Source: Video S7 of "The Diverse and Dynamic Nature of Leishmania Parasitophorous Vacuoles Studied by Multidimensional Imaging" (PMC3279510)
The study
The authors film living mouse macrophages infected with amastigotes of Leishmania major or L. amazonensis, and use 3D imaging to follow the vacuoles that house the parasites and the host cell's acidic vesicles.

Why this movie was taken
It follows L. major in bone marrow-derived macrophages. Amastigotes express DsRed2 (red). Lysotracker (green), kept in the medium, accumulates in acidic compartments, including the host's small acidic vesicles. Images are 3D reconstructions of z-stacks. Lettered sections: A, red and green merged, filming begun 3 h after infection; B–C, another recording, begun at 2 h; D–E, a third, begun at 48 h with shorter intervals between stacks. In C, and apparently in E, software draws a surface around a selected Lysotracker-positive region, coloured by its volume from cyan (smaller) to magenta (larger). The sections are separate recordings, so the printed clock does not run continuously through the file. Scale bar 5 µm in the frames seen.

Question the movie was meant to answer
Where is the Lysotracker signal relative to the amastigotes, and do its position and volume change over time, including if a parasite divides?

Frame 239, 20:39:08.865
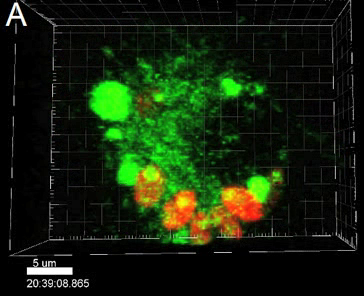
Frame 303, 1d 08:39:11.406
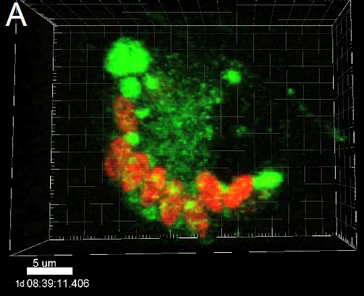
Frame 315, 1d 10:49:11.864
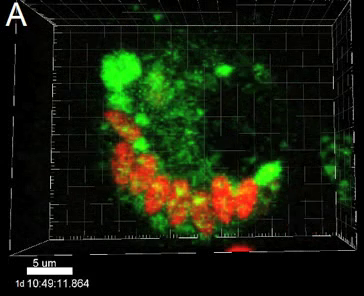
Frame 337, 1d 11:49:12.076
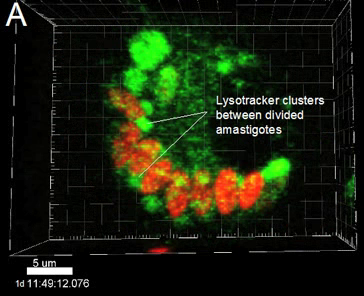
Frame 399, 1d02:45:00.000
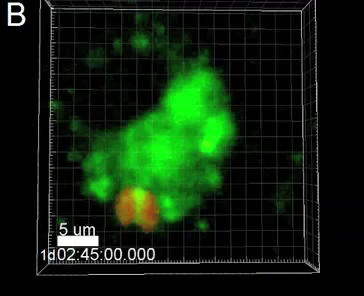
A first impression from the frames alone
Polar acidic spot is lost around division but kept by non-dividing neighbours. Seen: at 20:39 each 'division-prone' amastigote has a bright Lysotracker spot at its inner pole, and the brighter one still has it at 23:29. By 1d 03:19 both are large and rounded with almost no spot over their DsRed2. At 1d 07:49-08:39 the fresh daughters mostly lack a clear polar spot. The two middle bodies in the same host show spots through 11:49 and do not divide. Inference: the acidic compartment may follow the parasite cycle, being dispersed, neutralised or detached before fission and rebuilt later. Position alone would not predict this. Rotation, depth or brighter DsRed2 hiding the spot could mimic it, and there are few parasites.

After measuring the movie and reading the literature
Parasites lose their acid spot before dividing
In one filmed macrophage, three of three Leishmania major parasites lost a small acidic spot at one end before splitting, while two neighbours that were not about to divide kept theirs.

Not tested: no raw z-stacks, lysosome or membrane marker, or pH probe exists here, so what the spot is and how it goes cannot be settled.

A Leishmania major amastigote in its tight vacuole often carries one Lysotracker-positive spot about 1 µm wide at one pole. In section A of Video S7 it is lost before fission in three of three measured parasites, including one the first reader did not list. Contrast was 101-140, 112-158 and 87-133 with the spot present, and 42, 42 and 55 in the last stack before each cleft. Two middle bodies in the same stacks had median contrast 119; one of 42 values fell below 75, at a mask edge where the spot is visible. Steady DsRed2 and cytoplasmic dye argue against masking and bleaching. Two of the three losses rest on a single stack; the left parasite was spotless for about five hours.

Absence is not confined to the moment before fission. The middle bodies, born early in the film, lacked clear spots for hours and were reliably spotted by 21:09. Several later daughters stayed weak or spotless to the end. The pattern is loss before division and a spot-poor period after it.

In Video S8A two of two dividing parasites look spotless about an hour or less before splitting, about eight hours apart. The measurement there did not confirm it: divider and neighbour read 48-73 and 57-79 before the first split, with host vacuoles touching the masks. S8A is support by eye only.

The likeliest reading is an acidic or endocytic pole, perhaps the flagellar pocket with its endosome or lysosome, that cycles with division. Polar dextran spots in Video S5B fit uptake there. The main rival is a vesicle that detaches: the left parasite has a green body just outside its pole after the loss, later beside its daughters.

The source paper describes polar clusters before division, suggests the flagellar pocket, and reports clusters between daughters. Figure 4E plots whole-parasite Lysotracker falling over ten hours before division, with a brief late rise, and recovering about fourteen hours after. It does not state that the spot vanishes before fission or compare neighbours.

The principle is known. In L. mexicana promastigotes the lysosome disassembles in late G2 and is rebuilt in G1, with little endocytosis in cytokinesis. Six searches found no such cycle filmed in amastigotes inside macrophages. This is a new case of a known kind, resting on three measured divisions and two seen by eye.

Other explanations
1. Detachment: a host- or vacuole-derived acidic vesicle sits on the pole, leaves before fission and may become the cluster between daughters. About 22%. For: a green body sits just outside L's pole from 1d00:09 and lies beside its daughters later. Against: no such body is seen for M; R abuts a large host vacuole and cannot decide. Not excluded.
2. Dilution, gradual fading or bleaching. About 10%. For: S8A spots weaken over hours and green in its parasites falls overall; Figure 4E also falls gradually. Against: in section A the neighbours keep full spots in the same stacks, and M and R drop within one or two stacks.
3. Rotation, depth or red masking. About 8%. For: M and R have one spotless stack each, and the render filter of section A is not stated. Against: loss is in the green display with steady red, and spots otherwise survive turning in 41 of 42 neighbour measurements.

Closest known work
Nearest, opened: PMC7002101. In L. mexicana promastigotes the lysosome and its microtubule disassemble in late G2, are absent in cytokinesis and reassemble in G1; endocytosis is very low in cytokinesis. It cites older work on lysosome breakdown in dividing Leishmania and a similar T. cruzi cytostome cycle. Same: loss before fission, later return. Different: promastigotes (only stills of axenic amastigotes), another species, protein markers rather than acidity, no host cell. Left as new: the timing of loss of a Lysotracker spot in L. major amastigotes followed live inside a macrophage, with non-dividing neighbours as comparison.
PMC3279510 (source, opened): same recordings; clusters described, Figure 4E plotted, loss not stated.
PMC2998430 (opened at passages): L. major amastigotes with Lysotracker; passages read do not mention a spot cycle.
PMC4534133, PMC4760377 (search listing only): cytokinesis in macrophages; flagellar-pocket structure.

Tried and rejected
Automatic peak listing in S8A picked up the panel letter. Segmented measurement there was contaminated by touching host vacuoles and did not separate the dividing parasite from its neighbour, so S8A counts only by eye. Dextran spots in S5B could not be followed through division. Spot return in section A daughters was too noisy to time. 'Non-dividing neighbours keep it' holds for N1 and N2 once established, not for young daughters.

